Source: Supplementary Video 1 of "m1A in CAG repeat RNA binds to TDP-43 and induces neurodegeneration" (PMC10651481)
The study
The authors ask whether a methylated adenosine, N1-methyladenosine (m1A), in CAG repeat RNA affects the RNA-binding protein TDP-43. They use human cells, mouse tissue, worms, flies and purified components.

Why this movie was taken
It belongs to a set of four (Videos 1–4) comparing droplets of purified recombinant TDP-43–eGFP without RNA or with synthetic (CAG)7 RNA carrying 0, 1 or 3 m1A. The four share one caption, which does not assign conditions; from the listed order this one is probably the no-RNA control, but that is not certain. There are no cells. Green is eGFP fused to TDP-43, so brightness reports where the protein is; any RNA is not labelled. TDP-43–eGFP (50 µM) was imaged by confocal microscopy; the phase separation assays used a 100× oil objective and 10% dextran as a crowding agent. Single panel; no clock or scale bar is visible in the supplied frames, and the frame interval is not stated.

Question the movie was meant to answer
How do TDP-43–eGFP droplets behave over time, including when they come close to one another, in this condition?

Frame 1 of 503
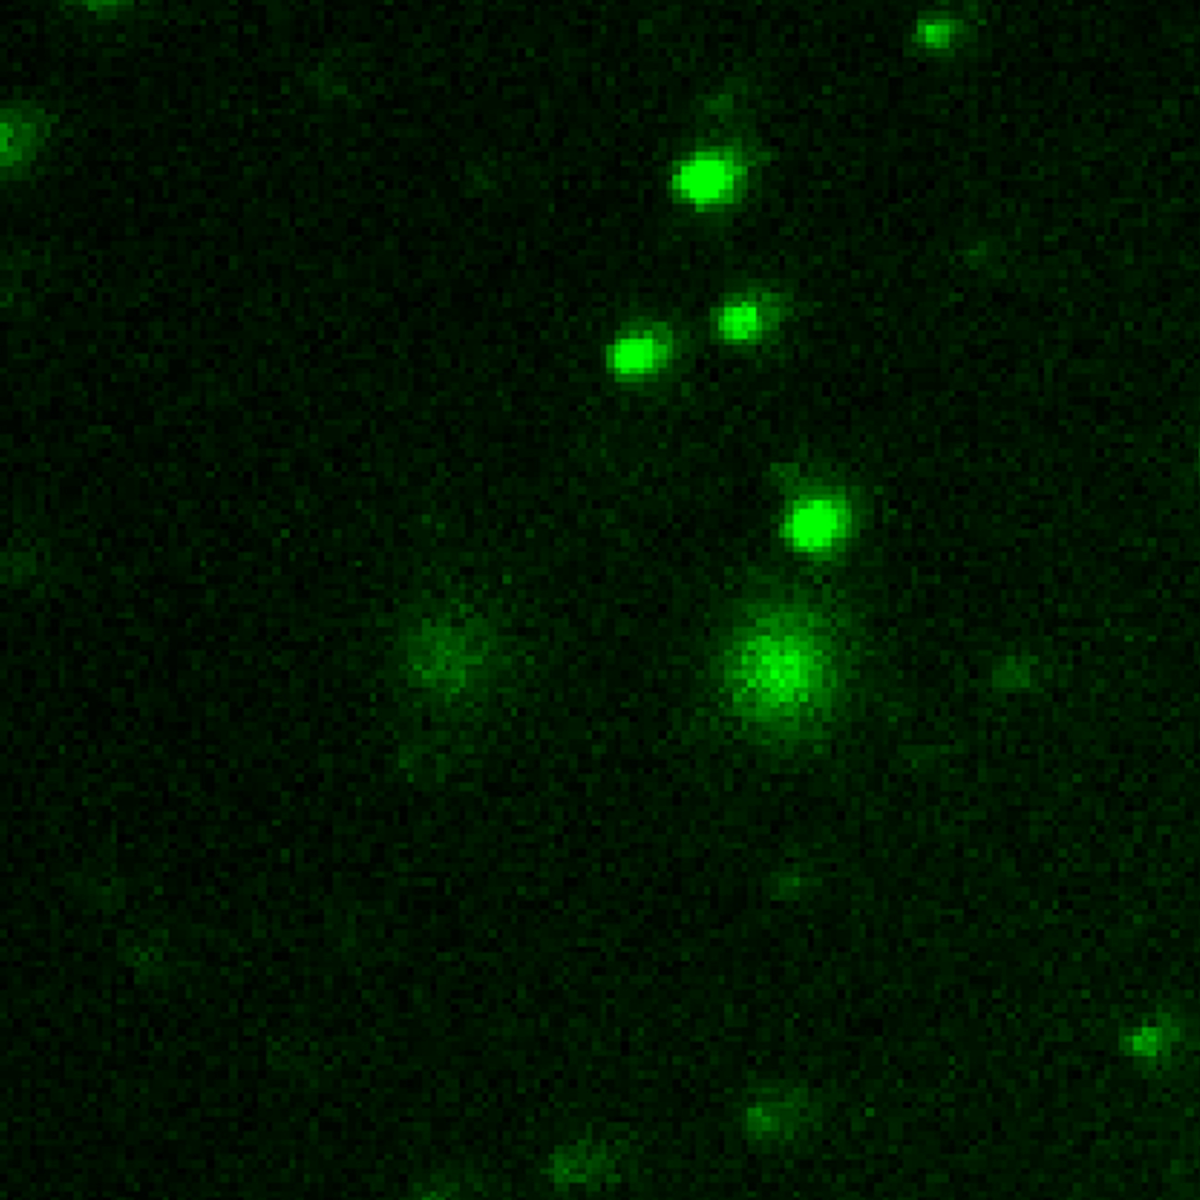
TDP-43 is a nuclear RNA-binding protein that here has only itself, solvent and dextran, plus possibly unlabelled RNA, to interact with. From other work, its N-terminal domain oligomerises, two RNA-recognition motifs bind RNA (preferring UG-rich sequences), and a disordered, prion-like C-terminal tail makes weak, multivalent contacts. Above a saturation concentration these contacts let the protein demix into a dense phase, and dextran lowers that threshold by crowding. In cells, such condensation is thought to support RNA processing, whereas hardened or aggregated TDP-43 marks ALS and related diseases. The movie probes the material state of the dense phase: liquid droplets that touch should merge and round up, while gel-like or solid ones should stick without relaxing.

The protein has already demixed, since TDP-43–eGFP is concentrated in scattered, compact bodies against a dim surrounding phase. The bodies are few and mostly small, probably reflecting limited growth or coalescence so far. The broad, hazy ones are probably droplets above or below the focal plane, so their brightness is not a measure of protein content. Two bodies lie close together but remain separate, as does the bright one beside the large hazy one. A single frame cannot show whether any of them are fluid.

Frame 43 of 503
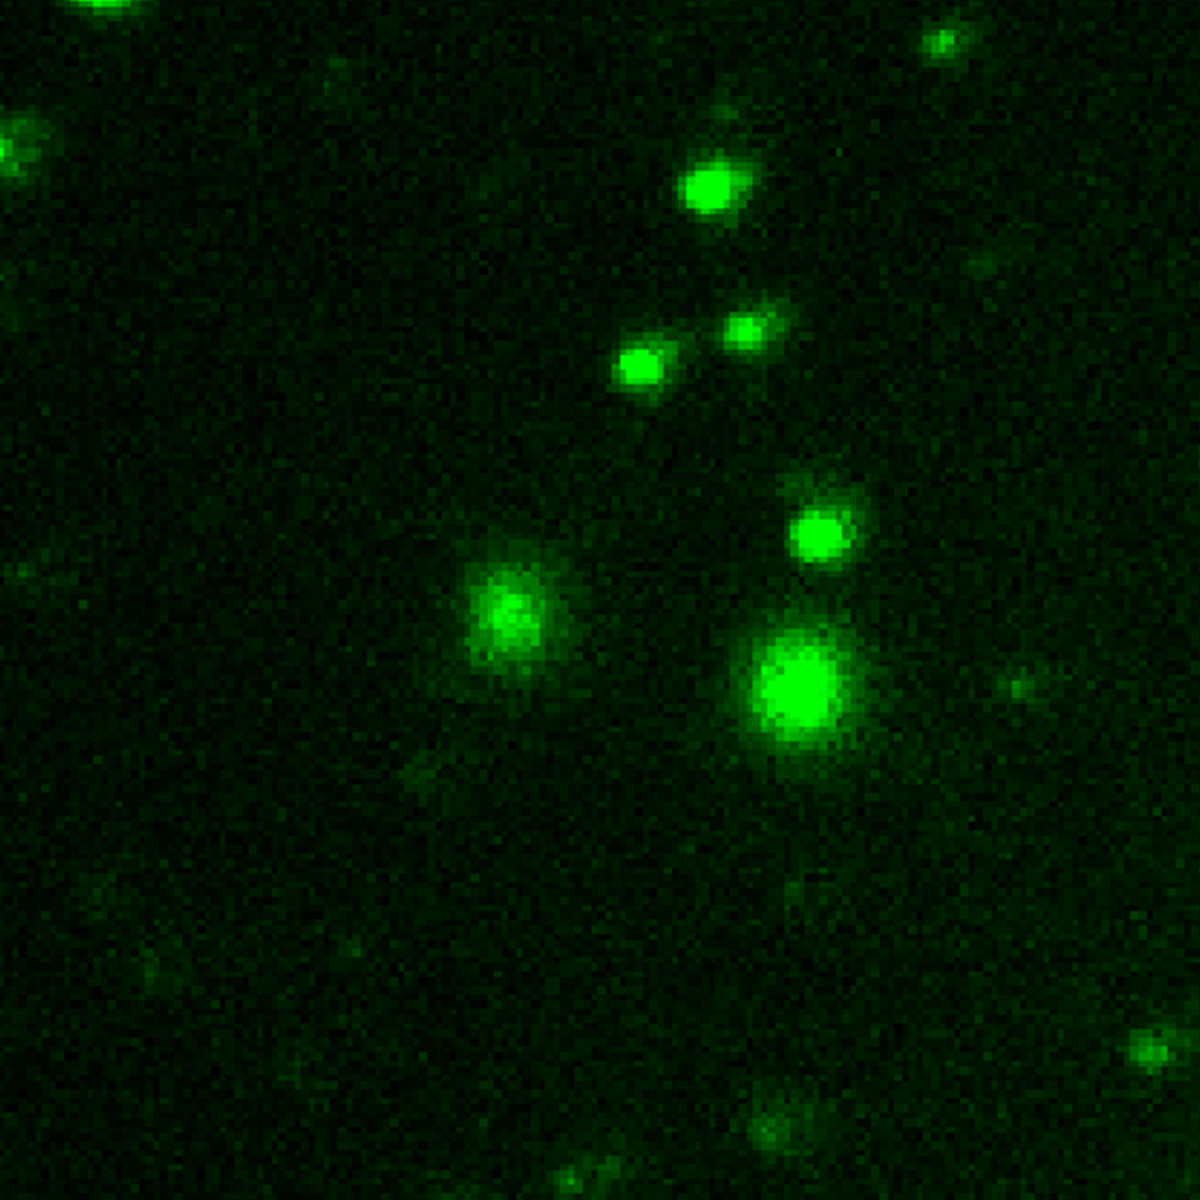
Two populations of TDP-43–eGFP droplets now separate by mobility. The two larger, hazy droplets move independently. The smaller one travels several times farther than the shared shift of the field, mainly toward the close anchored pair: their separation falls by about a fifth, against about a tenth for its spacing from the larger droplet. The larger one wanders back and forth with little net movement, as expected for thermal motion of suspended droplets. The small, compact droplets keep their spacing and share only the field's shift, so they are probably stuck to the coverslip. Their similar one-sided flare is probably optical, not evidence of incomplete rounding.

Both mobile droplets brighten, the larger one first, without visibly taking in a neighbour. Most likely they are settling into the focal plane, as the denser protein phase would, which supports the earlier out-of-focus reading. Uptake of dissolved protein could also contribute, but the small droplets show no matching gain.

No contact or fusion has occurred. The close pair's persistence says little about fluidity, since anchored droplets that do not touch cannot merge.

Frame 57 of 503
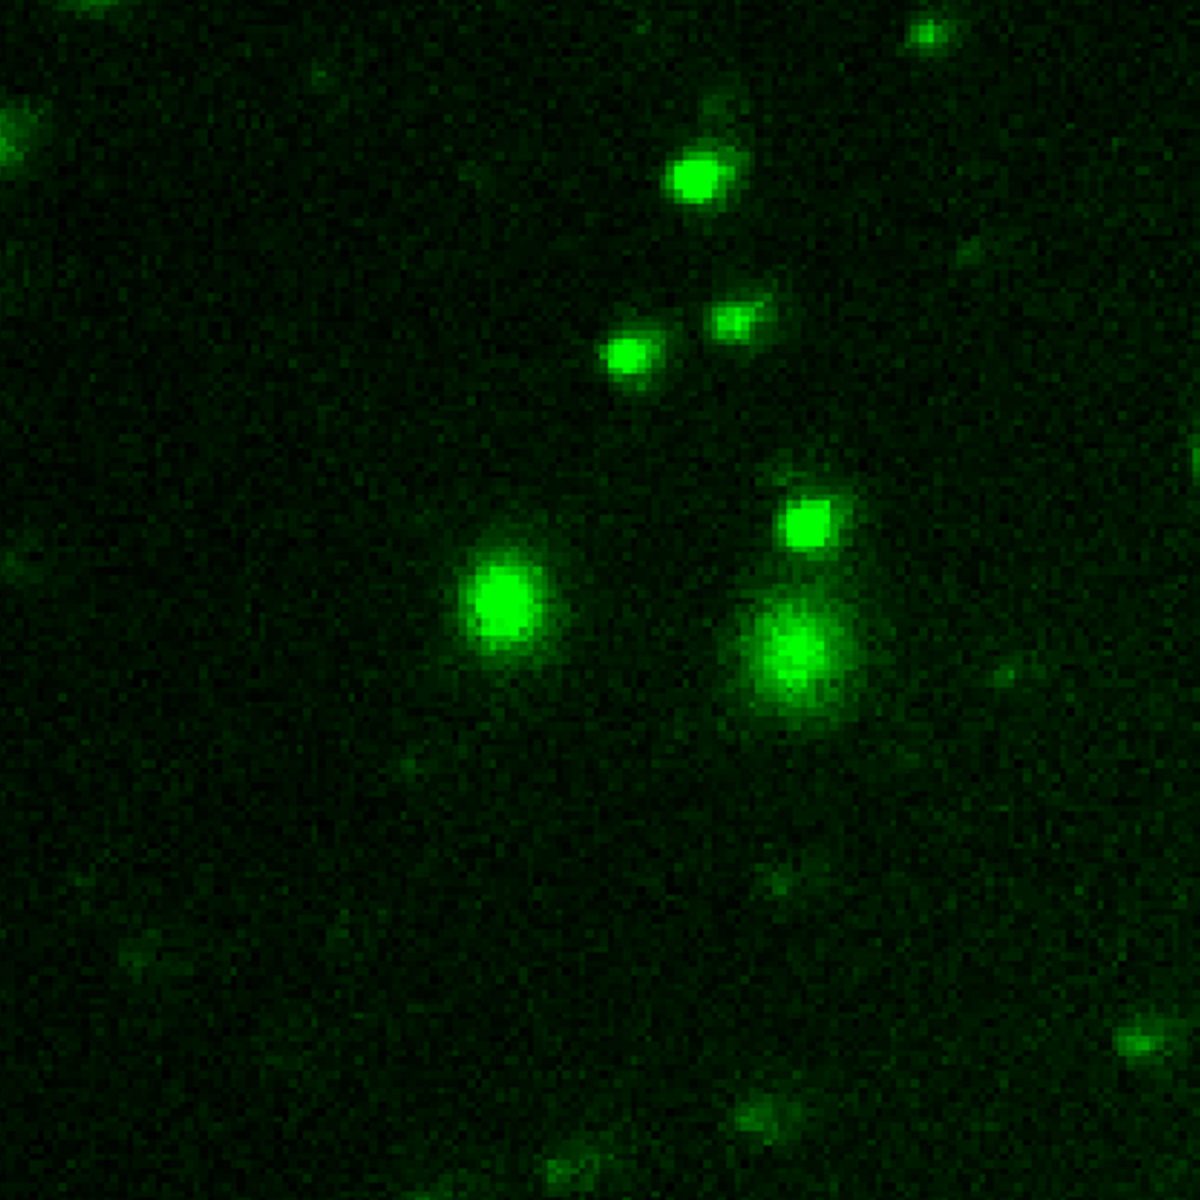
The two mobile TDP-43–eGFP droplets are still suspended and probably bob through the focal plane by thermal motion. Their signals now change in opposite directions: the smaller brightens sharply while the larger dims and turns hazy. The compact droplets hold their spacing and stay about as sharp, so a shift of the whole focal plane is unlikely. This reversal weakens my earlier reading of steady settling and argues against protein uptake as the main cause of the brightening. Transfer of protein between the two is also unlikely, because ripening normally feeds the larger droplet and this one does not clearly shrink.

Beyond the common drift, the larger droplet moves toward the anchored compact droplet beside it, narrowing their gap. Their blurred edges nearly meet, but no bright neck joins them and they may lie at different heights, so contact is not established. No fusion has occurred, and fluidity remains untested.

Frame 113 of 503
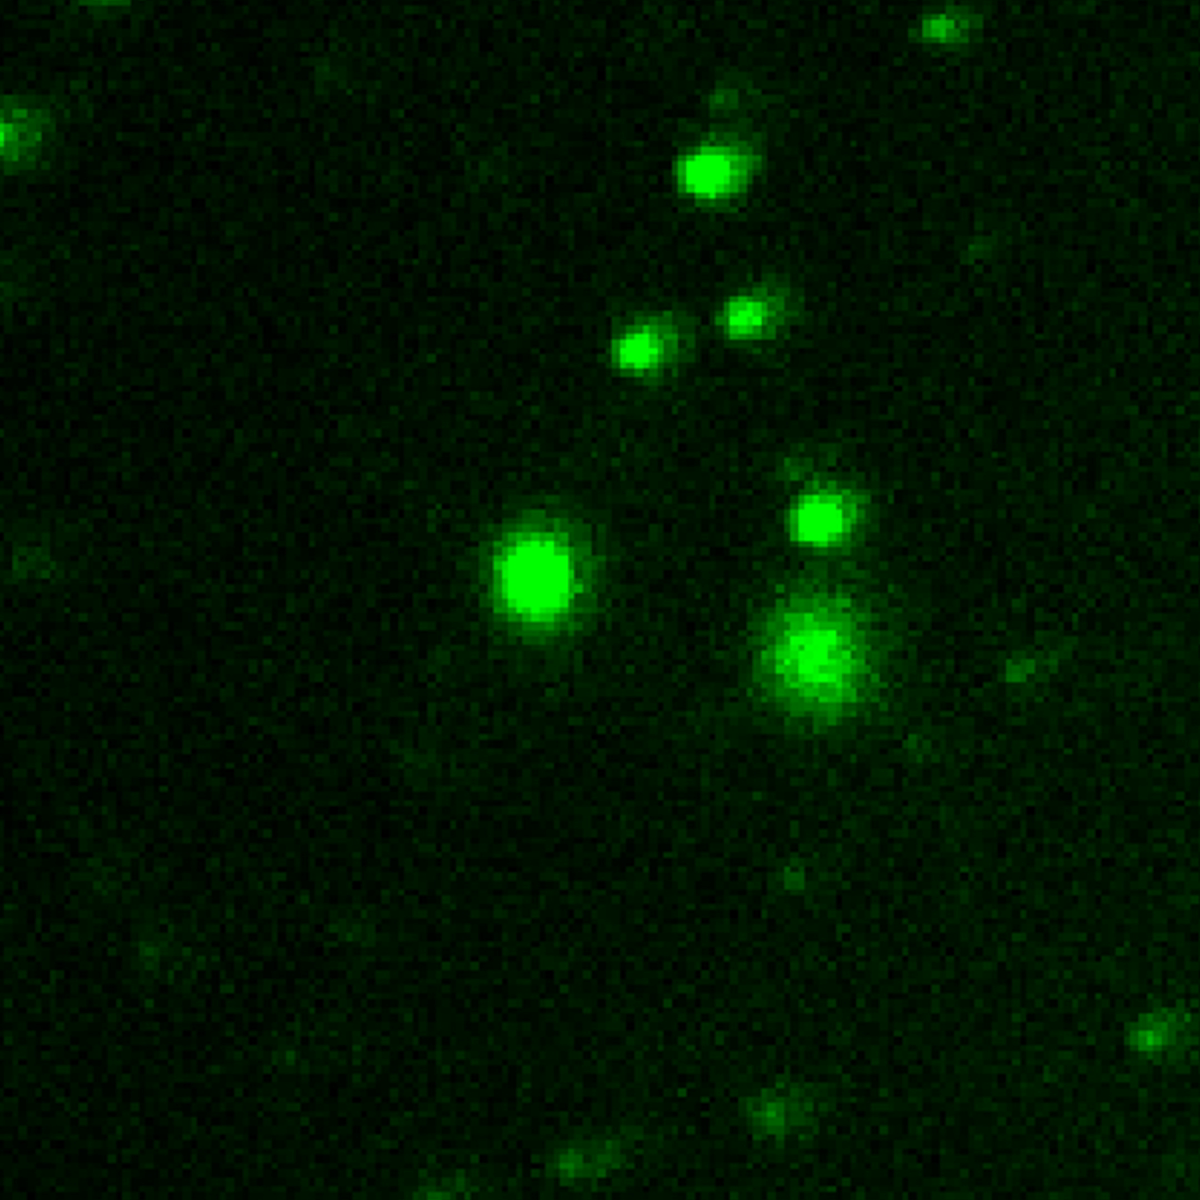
The suspended TDP-43–eGFP droplets keep diffusing, and the close approach of the larger one to its anchored neighbour does not become a merger. Their gap widens, narrows and widens again, with no bridge between them, so the earlier narrowing looks like one swing of thermal motion, not lasting attraction. They may simply pass at different heights; one failed encounter cannot show that the droplets are solid or resist coalescence.

The smaller mobile droplet moves nearer the close anchored pair but remains well short of touching; its spacing from the larger mobile droplet is almost unchanged. Its bright core expands, then contracts slightly, while the larger one stays dim and partly recovers, which supports movement through focus over net protein gain or loss. Its core also looks rounder, but clipped brightness or motion during scanning could explain that, so it is not evidence of liquid relaxation.

The anchored droplets keep their spacing and size, showing no detectable growth or ripening over this interval.

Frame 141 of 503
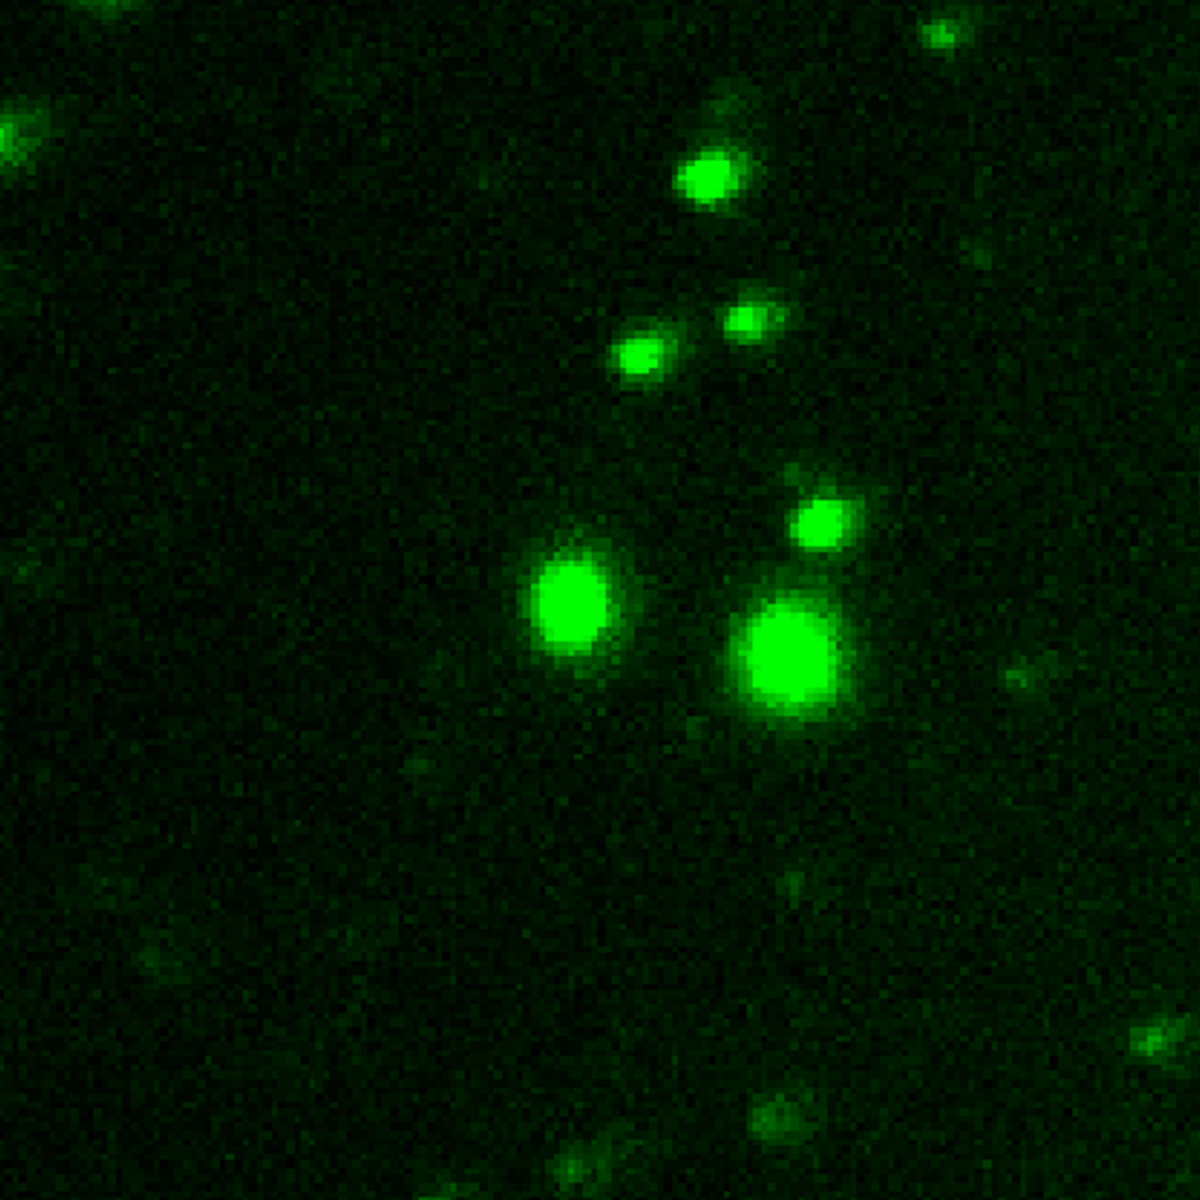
The two suspended TDP-43–eGFP droplets are now approaching each other, and both contribute. After allowing for the shared shift of the field, the smaller one covers about three-fifths of the closing distance and the larger one the rest, as expected if drag lets the smaller droplet move more freely. Their centre-to-centre distance shortens by about a quarter, leaving a dark gap of roughly one droplet width. Thermal motion can explain this; flow in the sample is possible, and nothing yet shows attraction.

The larger droplet regains its bright core by mid-interval and keeps it while its neighbour stays bright. No droplet visibly joins it and the anchored ones do not shrink, so it has probably returned toward the focal plane, not gained protein. Both now probably lie at similar heights, which makes a real collision more plausible than in the earlier near miss.

The larger droplet slides sideways past its anchored neighbour without a bridge forming. It looks rounder than mid-interval, but with no merger to relax from, that small change does not establish fluidity.

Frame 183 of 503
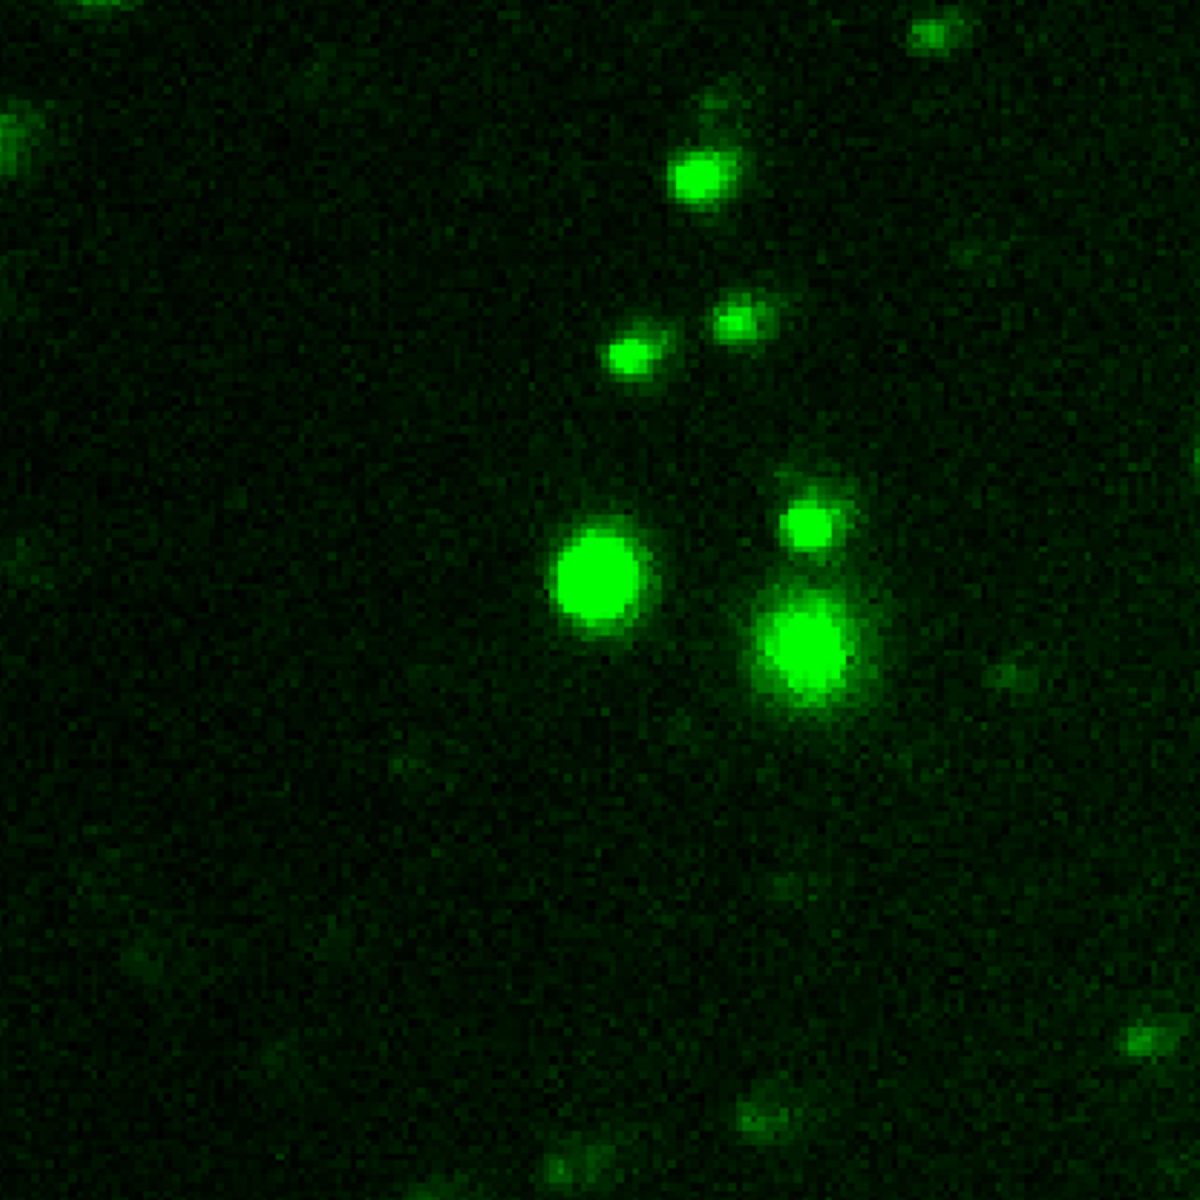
The approach of the two suspended TDP-43–eGFP droplets stalls without contact. Relative to the anchored droplets, both now move the same way, with the smaller one trailing behind the larger, so their spacing narrows only slightly before reopening to nearly its starting value. Two independent thermal walks could coincide like this, though weak flow could carry both, and neither reading requires attraction.

The larger droplet first swings closer to its anchored neighbour than on its earlier swings, until their blurred edges almost meet, then backs partly away without a bridge. Both are bright at closest approach, so a height difference is no longer the only explanation: the dense bodies themselves probably stop short of touching, and only their halos meet. Without contact, the near miss says nothing about whether coalescence is slow or resisted.

The smaller droplet's bright core expands as its halo thins into a sharper edge, while the larger droplet turns hazier. That pattern fits opposite movements through focus better than protein exchange, so the similar heights I inferred earlier probably did not last. The anchored droplets keep their signal to within a few percent and hold their spacing, so bleaching and whole-field defocus are negligible here. Fluidity remains untested.

